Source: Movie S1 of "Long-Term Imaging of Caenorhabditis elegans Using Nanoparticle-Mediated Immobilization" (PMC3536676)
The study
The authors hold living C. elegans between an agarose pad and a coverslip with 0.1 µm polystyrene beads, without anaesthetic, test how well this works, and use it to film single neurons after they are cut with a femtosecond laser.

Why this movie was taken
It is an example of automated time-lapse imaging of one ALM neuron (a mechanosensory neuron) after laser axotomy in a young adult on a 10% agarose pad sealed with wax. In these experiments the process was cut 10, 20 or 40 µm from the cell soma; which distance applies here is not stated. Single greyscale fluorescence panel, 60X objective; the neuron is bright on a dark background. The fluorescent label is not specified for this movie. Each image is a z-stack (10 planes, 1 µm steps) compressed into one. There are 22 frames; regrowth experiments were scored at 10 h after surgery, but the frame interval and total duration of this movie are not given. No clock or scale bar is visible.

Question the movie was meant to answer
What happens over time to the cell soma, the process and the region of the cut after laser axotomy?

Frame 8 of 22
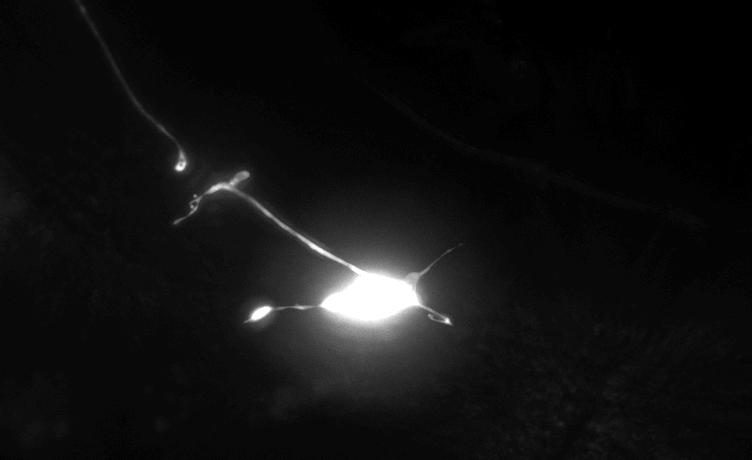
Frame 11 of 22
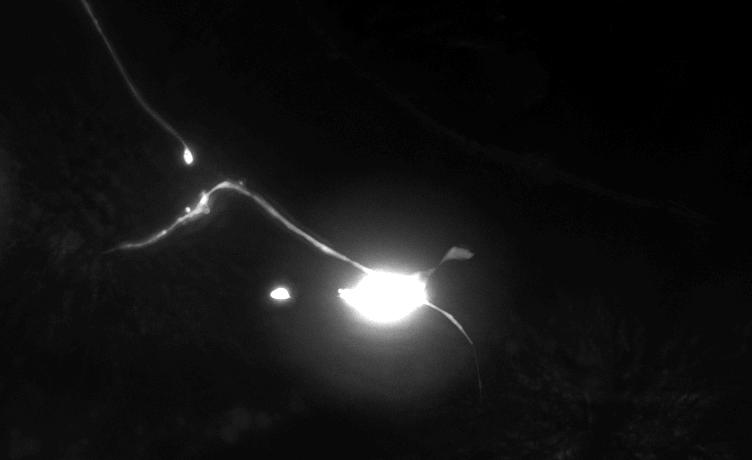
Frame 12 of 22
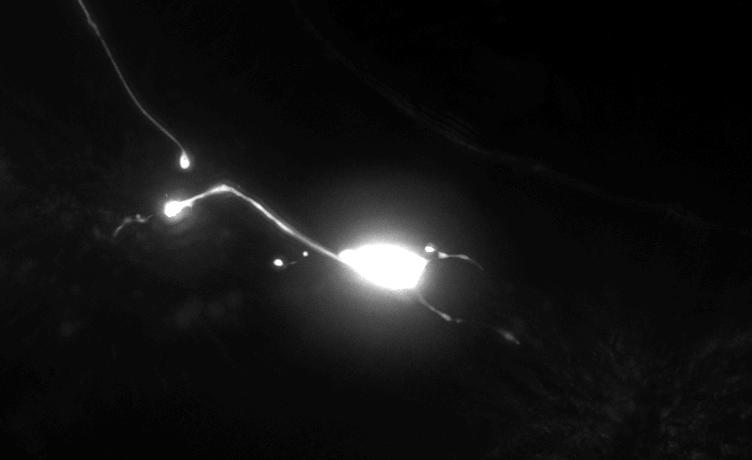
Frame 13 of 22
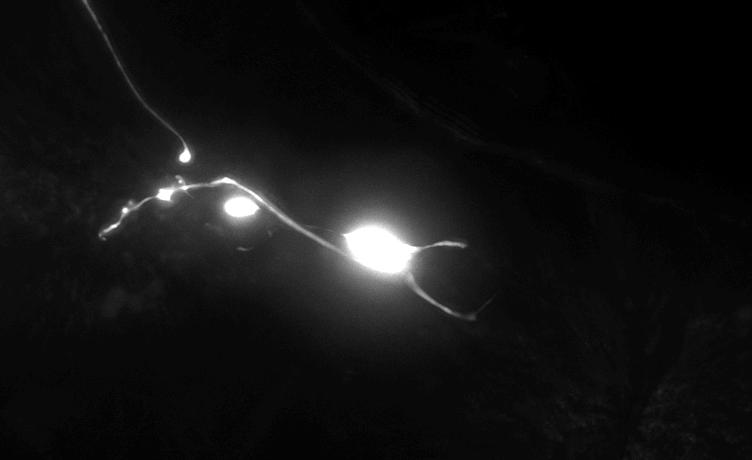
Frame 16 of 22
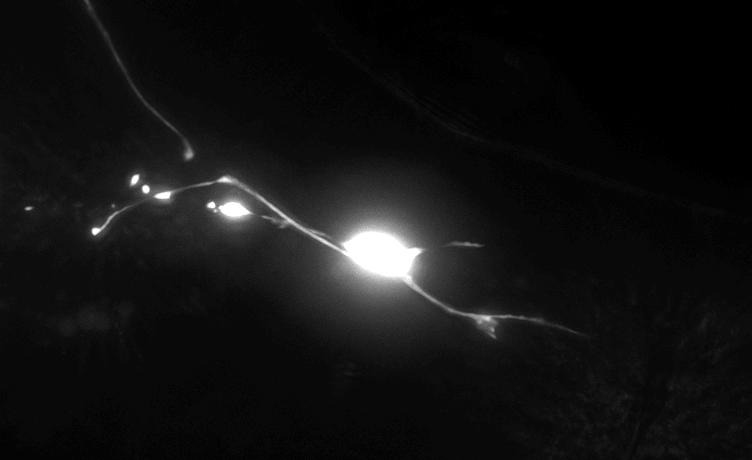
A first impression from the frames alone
The soma shifts across its axon's line, and the axon and anterior sprout swap sides. Seen: through frame 11 the axon enters the upper edge of the soma and the failed anterior stub lies below it. The soma then moves toward the axon over frames 11-13 while the elbow at the cut stays nearly fixed. From frame 13 the axon joins the lower edge and a thin strand leaves the corner above it. The two posterior processes keep their order, so a simple rigid roll does not explain the swap. Inference: the soma may be pulled by tension, or the sprout root or axon insertion may slide over the cell surface. Soma translocation is a response the notes barely explain.

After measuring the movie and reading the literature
Shifting internal tissue carries a neuron past its axon
In one squeezed, immobilised worm, a cut nerve cell's body slipped once across its own nearly still axon in the same time step as nearby deeper tissue lurched the same way, so moving tissue is a likelier cause than the injured cell pulling itself, though the cause was not tested.

No test of cause was possible: there is one cell, one movie, no z-stack, no tissue label and no uncut control.

What is seen. Through frame 11 the axon enters the upper edge of the ALM cell body and the anterior stub leaves below it; from frame 13 the axon runs into the lower-left edge with a thin strand above it. The centroid goes from on the axon's extrapolated line to about 28 px across it in a single interval, 11->12; the further rise to frame 13 is mostly shared with the axon. Axon and elbow barely move. The first reader's observation stands, as one event.

The reader's reading, tension in the injured neuron, is not supported. The reader said neighbouring tissue moving with the soma would count against it. The body-wall line shifted about 3 px in 11->12, but a deeper granule cluster jumped (-47, -111) px, upward like the soma. Over frames 9-22, after subtracting wall motion, granules and soma moved with the same vertical sign in 12 of 13 intervals, and the association holds without 11->12 (rho 0.78). I infer shear: the axon stays with the body wall while deeper tissue, perhaps gut or gonad, slides and takes the soma with it. Because the soma is saturated, the axon's root is hidden; if it joins a flat face, its visible entry would switch edges as the soma slides.

What counts against this. The granules move about 3.5 times as far as the soma, and sideways by 76 px at 12->13 with little soma response. Texture change in far deep regions does not track soma motion reliably, and part of the motion is shared by the whole preparation. The second soma jump, 7->8, has no trustworthy tissue vector, and the poor match points the wrong way. The co-motion test was devised afterwards. A partial roll cannot be excluded: preserved posterior order does not rule it out.

Fig. 5a seems to show this neuron at 0 and 10 h with a 20 um cut, but end points hide the jump. The paper reports about 40% widening on 10% pads and worms 'immobile' for over 10 h; in this animal a nearly still body wall did not mean still insides. A by-product: the loop bracketed 'from lesion' seems to trace to a strand from the soma corner (inference). Among papers opened, the nearest (PMC3358320) has the same cut without any soma shift in the passages read. I call this a mounting and tissue-motion effect of low interest; an uncut mounted ALM with a gut or hypodermal marker would settle it.

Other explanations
1) Active, tension-driven soma translocation or sprout traction (about 12%). For: sprouts are growing and retracting; soma moves less than tissue, and the 7->8 jump has no matching tissue vector. Against: axon and elbow do not straighten or shift measurably; the crossing is perpendicular to the axon and in one step with a tissue jump of the same direction (1 of 1 crossings). Not directly tested.
2) Roll or change of viewing angle of the cell alone (about 13%, and likely a partial component). For: two projections of four roots do not fix depth, so preserved posterior order does not exclude roll (geometry, inference); the cell tilts. Against: axon and wall line stay put. No z-stack to decide.
3) Stage drift, splice or refocus (about 2%): wall moved about 3 px in 11->12 and distal axon width is unchanged (4 px in frames 11, 12 and 13). Refocus is less well excluded for 7->8 (width 5 to 6 px, then 4).
4) Axon insertion or sprout root truly sliding on the membrane (about 3%): saturation hides the root, so untestable here.

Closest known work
Nearest opened: PMC3358320 (passages): ALM cut 20 um from the soma, time-lapse, including a 10% agarose preparation; regrowth and reconnection described, no soma displacement in the passages read. Left as new: only that in one movie the soma crossed its axon line once, which I attribute to mounting and tissue motion. PMC3536676 (source, opened): same movie, compression and immobility data; no soma jump in passages read. PMC6952388 (passages opened): touch-neuron axons held to epidermis by attachment structures, consistent with an axon staying with the wall; soma shift not treated in passages read. PMC11790904 (passages opened): leading-process tension drives somal translocation in migrating neurons; a lead for rival 1 only. PMC5839568 (abstract only): hydrogel-bead immobilisation; says physical constraints may affect physiology. Searches in checks returned no report of an ALM soma crossing its axon after axotomy (titles and openings only).

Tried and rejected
My first draft claimed that the two largest soma jumps matched the two largest deep-tissue changes. A stricter test in far, flare-free regions did not bear this out generally, and granule direction at 7->8 was unreliable and opposite, so the claim is narrowed to 11->12 plus step-by-step co-motion in frames 9-22. Large-patch template tracking gave poor matches. Column edge detection gave no clean band edge. Axon-line fit fails in frame 20 and is weak in 14, 17-19, 21, 22. Whole-field drift and whole-animal roll do not fit the nearly still axon and wall line. The reader's gradual 11-13 shift is one step, 11->12, relative to the axon.

